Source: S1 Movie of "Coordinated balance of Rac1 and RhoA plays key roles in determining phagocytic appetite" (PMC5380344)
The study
The authors use FRET biosensors to follow the activity of the small GTPases Rac1 and RhoA in living phagocytes while they meet and take up apoptotic cells, and test what these GTPases do in that uptake.

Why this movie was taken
It is part of the whole-cell measurements with physiological targets; companion movies use fresh thymocytes or a RhoA probe. The phagocyte is an L cell stably expressing the phosphatidylserine receptor stabilin-2 (L/Stab-2), transfected with the membrane-targeted Rac1 probe Raichu-Rac1/K-Ras-CT. An excess of mouse thymocytes, made apoptotic with dexamethasone, is added; they carry no probe. One panel shows the FRET/CFP ratio in eight pseudo-colours from blue (low ratio, less active Rac1) to red (high ratio, more active Rac1); the red-is-high direction is the usual convention, not spelled out in the paper. In this intensity-modulated display, brightness follows probe signal. Frames were recorded every 30 s; many frames in the file are repeats. No clock or scale bar is evident in the supplied frames, and the exact moment of addition is not stated.

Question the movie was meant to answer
Does Rac1 activity in the phagocyte change after apoptotic cells are added, and if so when and where, and how does it relate to movement of the cell membrane?

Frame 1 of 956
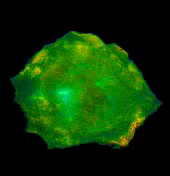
The phagocyte is an L cell, a fibroblast given the receptor stabilin-2 so that it can bind phosphatidylserine exposed on dying thymocytes. Engulfment requires actin to push membrane around the bound corpse, and in other phagocytes Rac1-GTP drives this through WAVE and Arp2/3. In Raichu-Rac1, GTP-loaded Rac1 folds onto a PAK-derived binding domain and raises FRET. The K-Ras tail holds the probe mainly at the plasma membrane, so the ratio reports the local balance between Rac1 activators (GEFs) and inactivators (GAPs). The experiment asks whether meeting apoptotic cells shifts that balance, and where.

For now, Rac1 activity is moderate over most of the cell and already patchy at its margin. The cell is well spread, with concave edges strung between pointed, probably adherent corners. Rac1 is most active along one short stretch of edge, shown in the close-up, with weaker patches elsewhere around the periphery; the pointed corners at either side read low. The active stretch is probably a ruffle or small lamellipodium, but one frame cannot show movement. The probe-rich, lower-ratio central spot may be thick or internal membrane. Thymocytes would be unlabelled, so contact cannot be excluded, and this patchiness may simply be basal ruffling.

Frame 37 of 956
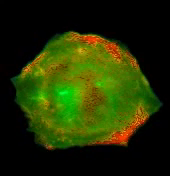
The phagocyte's FRET ratio first rises everywhere at once, then keeps climbing at a few margins. The first part is a single step between the first two recorded images, equally large in the cell body and at the edge. It could be a cell-wide response, but a uniform jump at the start could also be an imaging effect, so it is weak evidence for Rac1. Over the next two minutes the periphery rises about twice as much as the body, mostly where activity was already patchy, which better supports local Rac1 loading.

Edge movement follows no single rule. Along the upper front, activity rises first and the membrane then advances, filling notches into a smooth, convex front. The concave edge that was most active becomes stronger still but hardly moves, drawing in slightly near its corner, so an advancing lamellipodium is not supported there. Conversely, a small lobe bulges from the lower left while its ratio is still low. The pointed side corners stay low and nearly fixed, as adhesive anchors would.

Probably, GEFs recruited to the active stretches load Rac1. Stabilin-2 is linked to one candidate, ELMO1-DOCK180, through integrin αvβ5 (PMC6723754). Engagement of corpses could therefore explain this, but no engulfment cup is evident, and without the addition time spontaneous activation remains possible.

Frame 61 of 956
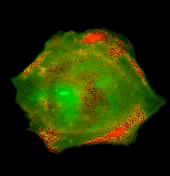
The phagocyte is redistributing active Rac1 rather than raising it further: the cell body barely changes while the margins remodel. Along the upper front, separate active patches first merge into a nearly continuous band. Thin, lower-ratio membrane then advances beyond it, and the band breaks up into one compact, very active patch and weaker fragments. At the concave edge highlighted earlier, which held still while strongly active, membrane now begins to broaden outward as the strongest activity falls back from the rim.

The lower left shows the reverse phase. The lobe that bulged out at low ratio draws back, and its margin becomes strongly active as it does so, while the neighbouring corner point pushes out only slightly.

In other cells, Rac1-GTP is lowest when an edge advances fastest and highest when it retracts fastest, as if Rac1 limits both movements (PMC8942371); that would fit here. Ruffles folding back are an alternative, as is local GAP inactivation at the tip, and ratios in very thin membrane are less reliable. One low-ratio side tip also creeps outward, so it is not the fixed anchor I suggested. The compact patch could mark corpse contact, but no cup is evident.

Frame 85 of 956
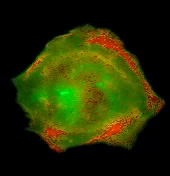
The phagocyte is extending Rac1 activation around one flank, linking zones that were separate. The compact upper patch spreads sideways into a band running down this side. Where the band reaches the shoulder, the thin, low-ratio fringe beyond it draws back or folds as the rim becomes active, which strengthens the ruffle alternative for that spot. Lower on the flank, the edge hardly moves under the active strip. Membrane instead advances where activity is moderate: at the upper crown, and along the lower right margin, where a broad, thin lobe continues to push out ahead of the active band set back behind it.

The pointed side tip switches on at its extreme end first, then widens and meets the flank band. Activity therefore probably starts there locally, through GEF recruitment, rather than simply spreading along the edge. That tip barely moves, or shortens slightly, so high Rac1 does not by itself mean protrusion; firm adhesion or contraction could hold it. It also shows that low activity at this tip was temporary.

The lower left corner intensifies too, while the cell body rises only slightly. Corpse contact could trigger these sites, but no cup is evident.

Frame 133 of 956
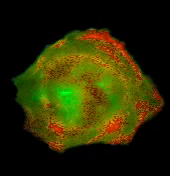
The phagocyte is repeatedly switching Rac1 on at new rims while older active zones remain behind or fade. On the upper flank, the low-ratio fringe first disappears as the crown draws back slightly, and one broad active band reaches the margin. Thin membrane then pushes out beyond it, the band splits, and the outer strand becomes the sharper one at the rim as the inner strand weakens. The lower corners show a similar inner and outer pair.

This probably reflects successive lamellipodia or ruffles, with GEFs recruited to fresh membrane while GAPs quench the older zone; a fold lifting off could also split the band.

The link between flank and side tip proves temporary: lower-ratio membrane fills the notch between them, and the tip's activity breaks into patches. Protrusion and Rac1 again part company, because one lower corner blunts and draws in slightly as its rim activates, while the opposite lower margin spreads with only moderate activity. Parts of the cell body rise modestly. No cup is evident, so corpse contact remains unproven.

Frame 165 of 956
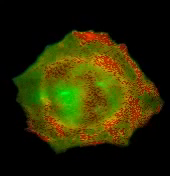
The phagocyte is raising Rac1 activity along the border of the thick cell body while its edges, taken together, stay about as active as before. On the upper flank, the inner active strand moves inward and strengthens while the rim strand thins and becomes patchy, so my earlier idea that the older zone was simply being quenched looks wrong there. At the side tip, the upper patch detaches from the rim as thin, lower-ratio membrane spreads beyond it, then breaks up. The lower patch swells and then settles inward, leaving the tip mostly low.

Ruffles moving rearward would fit, carrying their GEFs with them; in spreading fibroblasts, ruffles commonly travel this way. Fresh activation beside old sites could look similar, and thickness at this border may bias the ratio.

New rim activity still arises: it shifts along the crown, replaces the fading lower corner on the adjacent margin, and appears late along the bottom edge. A low-ratio oval amid active patches near the other lower corner might be a corpse site, but no cup closes around it.

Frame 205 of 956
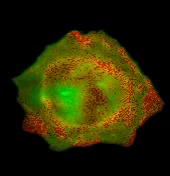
The phagocyte is reaching its highest overall Rac1 activity, about 12 minutes into the recording, as a new round of activation starts at its corners. The rise is now broad: the zone bordering the cell body holds near its maximum, although its strongest patches begin to loosen late. The side tip, which had gone low, fires a second time: activity reappears along its rim, then sweeps inward until it fills the tip and squeezes the low-ratio membrane behind it into a narrow strip. The tip barely advances. Repeated pulses suggest an excitable circuit, probably GEF feedback followed by GAP inactivation. The patch is dim, so it is probably thin membrane rather than a thick ruffle; the equally thin opposite tip stays low, so thinness alone cannot explain the high ratio.

One lower corner also fills from its rim, but it pushes outward, and the opposite lower corner activates late as its edge shifts slightly outward. The crown's activity shrinks to a smaller patch set partly behind the rim.

The suspected corpse oval loses its outline as the patches around it fade, making a corpse there less likely. No engulfment cup is evident.

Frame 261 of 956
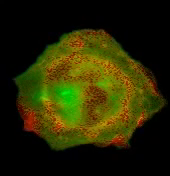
The phagocyte is passing Rac1 activity sideways along its edge, and membrane now advances at two of the places it reaches. Activity drains from the extreme side tip first and contracts onto the adjoining shoulder, which pushes outward under a thin active rim while the tip goes low again. The lower corner on the opposite side first intensifies, then its active zone spreads along the neighbouring margin, filling the notch there. This weakens my picture of the tip as a site pulsing in place: a lateral wave, probably GEF feedback igniting fresh membrane with GAPs quenching behind, fits better.

Advance is not universal. The remaining active lower corner shifts its activity around onto the bottom edge while its vacated flank draws in slightly.

The crown and bottom-edge patches instead leave the rim, move inward and weaken, with lower-ratio membrane outside them, as rearward ruffles would; the crown then reactivates on its far rim. The zone bordering the cell body loses its strongest patches, and the cell as a whole begins to come down from its peak, probably as GAPs gain on GEFs. No engulfment cup is evident.

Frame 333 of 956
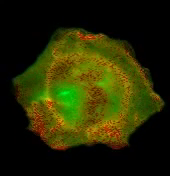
The phagocyte is running a cycle of Rac1 activity at two lower corners: it spreads along the edge, then moves inward and fades. At the left corner the patch first runs up the adjoining margin as a broad, strong band, then shifts down toward the next corner, drawing away from the rim and dispersing. That margin pulls in even while activity is high, so contraction or ruffle folding probably outweighs protrusion there. The next corner lights at its own rim while lower-ratio membrane still separates it from the band, so local GEF recruitment fits better than a simple continuous wave. The bottom-edge band likewise thickens toward the cell body and weakens before a new rim patch appears.

At the crown the same opposition shows. The central rim, which carries the strongest activity there, draws back slightly, while thin lobes push out on its left shoulder and along the upper flank, where rim activity is only moderate. Rac1 therefore does not visibly lead these protrusions, though ratios in such thin membrane are uncertain. The side tip briefly fires again without advancing. Strongly active membrane becomes less extensive overall. No engulfment cup is evident.

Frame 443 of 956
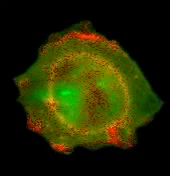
The phagocyte lets Rac1 activity sink to its least extensive since the opening minutes, then condenses it into a few strong foci. The crown's scattered rim patches fuse into one continuous, intense band, and thin lobes push out beyond it. Meanwhile the flank's active strip shrinks to a spot and disappears, its lobes smooth into a straight, low-ratio edge, and that side's tip stays low. The flank advance I described earlier was therefore temporary, as ruffling would be. The opposite, left tip, low until now, fires a small patch that lasts a few minutes and then weakens, so neither tip is permanently quiet.

The lower corners refocus too. On the left, the broad band contracts to a rim patch and an inner strand fades, then the next corner fires at its rim and bulges outward. At the opposite corner, the rim band gives way to a compact, very active column reaching the cell-body border as the corner widens outward. Activity partly surrounds a small oval there that is low in both ratio and probe; by the end the surround is open on its outer side, but the oval remains. This could be an attempted cup or folding ruffles, and no uptake is shown. Competition for a limited GEF pool could concentrate activity this way, but that is a guess.

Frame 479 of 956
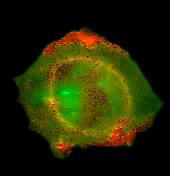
The phagocyte is widening Rac1 activity at two opposite margins while losing it on the left side. At the crown, the thin lobes draw back and the edge smooths as the central patch thickens inward. A separate patch then lights at the left shoulder, and finally both join one band reaching the rim. Strong Rac1 activity did not keep those lobes extended; backfolding ruffles or contraction would fit. A small new lobe appears only late.

At the lower right, a second patch ignites at the corner, on the far side of the low-ratio oval from the active column. The two close in and merge beneath it, so the oval is surrounded again and shrinks to a small spot, while activity spreads along both adjoining margins and the bottom edge straightens. Membrane closing over a bound corpse could look like this; so could two ruffles folding together. Growth at both sites together gives little support to GEF competition.

By contrast, the lower left lobe pushes thin, low-ratio membrane well beyond its active patch. No thymocyte is visible at any of these sites, so uptake is not shown.

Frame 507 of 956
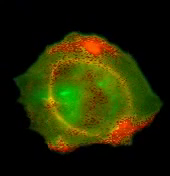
The phagocyte is gathering Rac1 activity from its rims into two compact zones next to the thick cell body. At the crown, the broad band thins on both sides while its centre rounds up and moves inward, leaving low-ratio membrane outside it that bulges slightly on one shoulder. At the lower right, the last of the low-ratio oval disappears as the column thickens into a solid active zone reaching the cell-body border; the outer corner fades, and activity leaves most of the bottom edge and spreads along the rim toward the side tip.

Both foci also carry a strong probe signal, so membrane is probably piled up there, as in ruffles folding rearward. Closure over a corpse or a gulp of fluid could look similar from above, especially where the oval has just filled, but no enclosed body remains visible, so uptake is not shown.

The lower left lobe collapses quickly, then Rac1 activity spreads along the new, shorter rim. That lobe was therefore brief, and Rac1 activity here follows retraction.

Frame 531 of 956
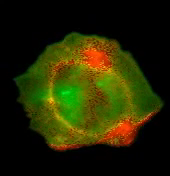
The phagocyte is carrying its crown focus of Rac1 activity rearward as one compact unit until it overlaps the border of the thick cell body. The active band beside it fades, and the focus broadens but stays strong in both ratio and probe signal. Such coherent travel favours a folded ruffle, with its Rac1 and GEFs, riding inward on retrograde actin flow, over separate patches firing in sequence. Inward transport of a bound corpse could look similar, but no excluded body or closing cup is evident.

Outside the focus, the crown's shoulder bulges further with only moderate Rac1 activity, so new membrane advances away from the peak.

The lower right focus stays beside the cell body. The strip leading to the side tip narrows onto the rim, and the low corner outside the focus reactivates abruptly at the end, probably by fresh local GEF recruitment. At the lower left, inner activity fades while rim activity runs along the bottom edge toward this zone, again without clear advance. The left side stays low.

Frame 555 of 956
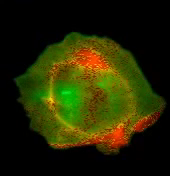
The phagocyte is turning Rac1-active edge into new protrusion on both sides of its lower right corner. Along the margin toward the side tip, where a thin active rim was already present, membrane with a low ratio first pushes out and fills the concavity. Rac1 activity then widens into a separate oval nearly filling this new membrane. Rac1 therefore leads the advance here and follows it into the fresh membrane, as expected if actin growth and new adhesions recruit more GEFs, although low early ratios in such thin membrane are uncertain.

A second low-ratio lobe extends beneath the corner while the active focus shifts from the cell-body border toward the rim, so that focus does not behave like a ruffle carried steadily inward. Local inactivation behind and reactivation ahead is more likely.

The crown focus stops moving inward, slides along the cell-body border and loosens, probably as its ruffle disperses. The paired lower lobes could be reaching around an unlabelled corpse, but no cup closes.

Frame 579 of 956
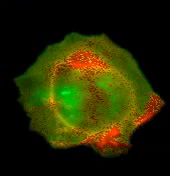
The phagocyte is relaying Rac1 activity outward along its side tip while splitting the focus at its lower right corner. The oval thins into a strip, runs along the rim to the extreme tip and then turns onto its upper side, firing for a fourth time a tip that had gone low. This spread from an already active neighbour fits a lateral wave of GEF feedback. The tip again hardly advances, and the newly filled concavity partly draws back under high activity, so that advance was brief.

At the corner, the solid column separates into a rounded patch near the cell body and a rim strand, which then rejoin on one side as a fork. The low-ratio lobe outside them widens, and the bottom-edge band fades. The inner patch persists, so I overread this as inactivation behind and reactivation ahead; splitting ruffles are likelier. The fork stays open, showing no closed cup.

The crown focus slides and disperses further along the cell-body border, while a small point protrudes from the crown rim without a strong Rac1 peak.

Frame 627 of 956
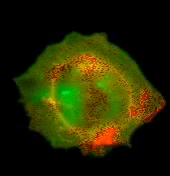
The phagocyte is sending Rac1 activity inward from its side tip while a new active rim forms behind it. The strip leaves the edge, bends into an L whose lower end reaches the cell-body border, and weakens as it breaks up. Activity then persists or rekindles along the tip's lower rim, separated from the L by lower-ratio membrane. The tip's earlier firing also swept inward, so repeated inward waves, with GEF feedback ahead and GAP inactivation behind, are likely. Only the upper shoulder clearly bulges.

At the lower right corner, the fork fuses into a solid, intense block that stays put, so the split I described was brief. Its rim strand shortens, the membrane beneath it retracts, and a small, patchily active lobe emerges farther along the bottom edge. Folding ruffles fit; the fork's gap fills in without any sign of a retained corpse.

The crown focus fades in ratio but keeps much of its probe signal, so Rac1 is probably being inactivated there rather than the membrane simply dispersing. A dimmer patch rises nearby on the cell-body border, probably by local activation.

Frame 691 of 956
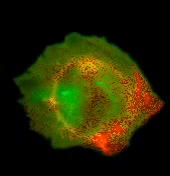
The phagocyte is activating Rac1 across its whole side tip, then breaking that zone up toward the upper shoulder. The L and the rim strip first join as the low-ratio gap between them switches on, and the tip becomes almost uniformly active. Activity then splits into a strand beside the upper shoulder, an inner patch and a weaker tip remnant. Because the gap reactivated so soon, my clean inward wave with GAP inactivation behind it looks too simple; renewed local GEF activity, then patchy inactivation or ruffling, fits better. The tip still does not advance.

At the lower right corner, the solid block stretches and separates. One patch settles beside the cell body, while the other extends into the small lobe, which becomes strongly active as it shifts toward the corner. Rac1 may support protrusion there, although folding ruffles could also divide the block.

The crown focus keeps losing ratio and its rim lobes flatten, while the left side stays low. No closed cup is evident.

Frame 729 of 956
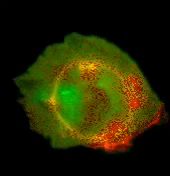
The phagocyte is finally turning its side tip into a broad protrusion while Rac1 activity withdraws behind it and then rekindles at the new rim. The tip is strongly active just before membrane with low to moderate activity pushes out from its underside and fills much of the concavity. Only the extreme point stays high. Activity then runs from that remnant along the new margin, sharpening into a narrow rim that almost reaches the lower right corner. So Rac1 peaks both before and after this advance, as expected if actin growth supplies fresh membrane where GEFs reload Rac1. My repeated reading that the tip fires without advancing no longer holds.

Meanwhile the shoulder strand moves inward to the cell-body border and breaks into patches, leaving low-ratio membrane outside it, as a rearward ruffle would.

At the lower right corner, the divided patches rejoin as the lobe flattens into a strongly active rim, again showing high Rac1 during partial retraction. The two active margins nearly meet but enclose no corpse.

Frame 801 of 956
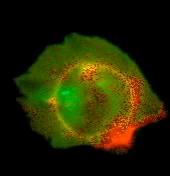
The phagocyte is concentrating Rac1 activity and membrane into one sustained focus at its lower right corner, the strongest yet at this site. The inner patch and active rim first close around a small, moderate-ratio gap. The gap then fills from the edges until the corner is nearly solid, while probe signal rises with the ratio. Membrane is probably folding and piling up as local GEF activity outpaces GAPs. The corner becomes more angular but does not advance; only a faint fringe appears beneath it late.

The neighbouring margin draws back near the corner, so the filling of that concavity was partly temporary. It leaves a smooth, rounded notch lined by active membrane, continuous with a thin active rim to the side tip. An unlabelled corpse could sit in this notch, but tension between two adhesive corners would also round the edge, and no arms close across it.

The shoulder patches re-form one column along the cell-body border, then weaken, so their break-up was brief. Where the crown focus had come to rest on that border, ratio and probe signal start to rise again, so Rac1 inactivation there was not final.

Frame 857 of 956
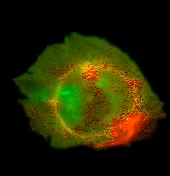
The phagocyte is turning its sustained Rac1 focus into a broad protrusion that fills the notch beside its lower right corner. The focus first extends along the notch edge. Thin membrane then pushes out from that edge until it nearly reaches the side tip. Most of this membrane is already high in ratio, with only a faint, lower-ratio outer fringe. Rac1 therefore precedes this advance and occupies the fresh membrane, consistent with GEF feedback and Arp2/3-driven actin growth.

The old edge persists as a probe-rich ridge, probably thick or folded membrane. Meanwhile the side tip's rim activity fades, the fringe beneath the corner retracts and the cell-body column weakens. Activity does not retreat to this corner alone, because the patch on the crown side of the cell-body border keeps strengthening in ratio and probe.

The notch fills as one sheet, with no arms around an excluded body, though a corpse above or below the sheet could be missed. A small pocket opens inside the focus. It is dimmer in probe but just as high in ratio, so it does not show Rac1 inactivation; a gap between folds, thinner membrane or a nascent cup could each produce it, and uptake remains unproven.

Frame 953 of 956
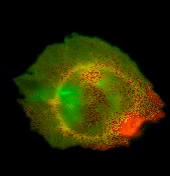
The phagocyte is withdrawing its new sheet while the active membrane at the lower right corner folds into a ring and then condenses. The sheet's edge first straightens, then pulls back to reopen the notch under high Rac1 activity, so that protrusion was brief. The earlier pocket fills, but a rounded, probe-poor area appears beside it, bordered by a thin, probe-rich band. Band and centre have the same high ratio, so the ring shows where membrane is piled up rather than where Rac1 is on or off. It tightens, its centre shrinks to a small spot, and it merges with the solid focus.

This is a strongly cup-like sequence. Rac1 and actin could be closing membrane around an unlabelled thymocyte, but a circular ruffle or a fluid-filled macropinocytic cup would look similar; uptake remains unproven.

The side tip fires again, and activity passes onto the upper shoulder, which bulges slightly as the tip shortens; the bottom edge reactivates late. The patch on the crown side of the cell-body border holds through most of this and then fades, probably by Rac1 inactivation. Without the addition time, stimulation by corpses cannot be separated from basal ruffling.

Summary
The phagocyte keeps Rac1 in balance between GEFs that load it and GAPs that switch it off, and Raichu-Rac1 reports that balance mainly at the plasma membrane. The file holds about 120 recorded images over roughly an hour; eight file frames make 30 s.

The ratio steps up everywhere between the first two images, then climbs faster at edges than in the cell body. It peaks across the whole cell near frame 201 (about 12 min), when active zones ring much of the periphery and cell-body border, then settles to a plateau slightly lower but well above the start. Strong activity is least extensive near frame 375, then condenses into foci at the crown and lower right corner (443–479). The crown focus moves to the cell-body border (507–555), loses ratio (627–691), rekindles (about 740–880) and fades again (953). The side tip fires repeatedly and finally protrudes (729). The lower right focus intensifies (801), extends a sheet (857) and condenses through a ring as that sheet withdraws (953). Most protrusions are temporary. GEF feedback, actin growth and rearward ruffling probably drive this cycle.

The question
Partly. Rac1 activity rises over about 12 min and stays raised for the hour. The initial step is weak evidence: it is uniform, and the companion cell given fresh thymocytes shows the same step, which there reverses within about 4 min before a smaller later rise. The sustained, edge-rich rise is what sets this cell apart, so apoptotic cells are a plausible cause. But this is one cell per condition, the addition time is unknown and thymocytes are not visible.

Activity changes mainly at edges, corners and foci near the cell body. Averaged over the margin, the rim ratio is relatively low when membrane advances fastest, rises over the next 2–3 min, and is highest when membrane retracts fastest. Other cells show the same low and high points, where Rac1 was found to limit both movements (PMC8942371). Rac1 precedes advance in places (upper front at 37; 857), but strong activity often accompanies retraction (61, 333, 953). Low ratios in very thin membrane could exaggerate this, since ratio imaging is error-prone at thin edges (PMC8418531).

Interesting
1. The side tip fires in separate episodes (frames 85–157, 173–229, 270–305, then from about 560), with activity moving along edges or inward; the opposite tip fires once (about 371–427). Rac1 may be excitable here, through GEF feedback and delayed GAP inactivation. Recurrence is clear; mechanism is a guess. A non-responsive probe and brief optogenetic Rac1 activation would test it.

2. Gaps at the same lower right corner are surrounded and filled three times (443–507, 753–801, 857–953). The first gap is low in ratio and probe, the last only in probe. Each could be a phagocytic cup, circular ruffle or macropinosome. Rings are not specific to corpses: a bright ring also forms in the fresh-thymocyte companion. I am confident of the shapes, not their identity. Labelled thymocytes, fluid-phase dextran and three-dimensional imaging, with phosphatidylserine masked, would separate these.

3. A thin, probe-rich ring of moderate ratio sharpens around the cell body by frame 479 and persists to 953. The cell may be separating a thick body from a flat lamella, perhaps at an actin arc. The ring is clear, but thickness could explain it. F-actin and myosin II labels, a volume dye and myosin inhibition would help.

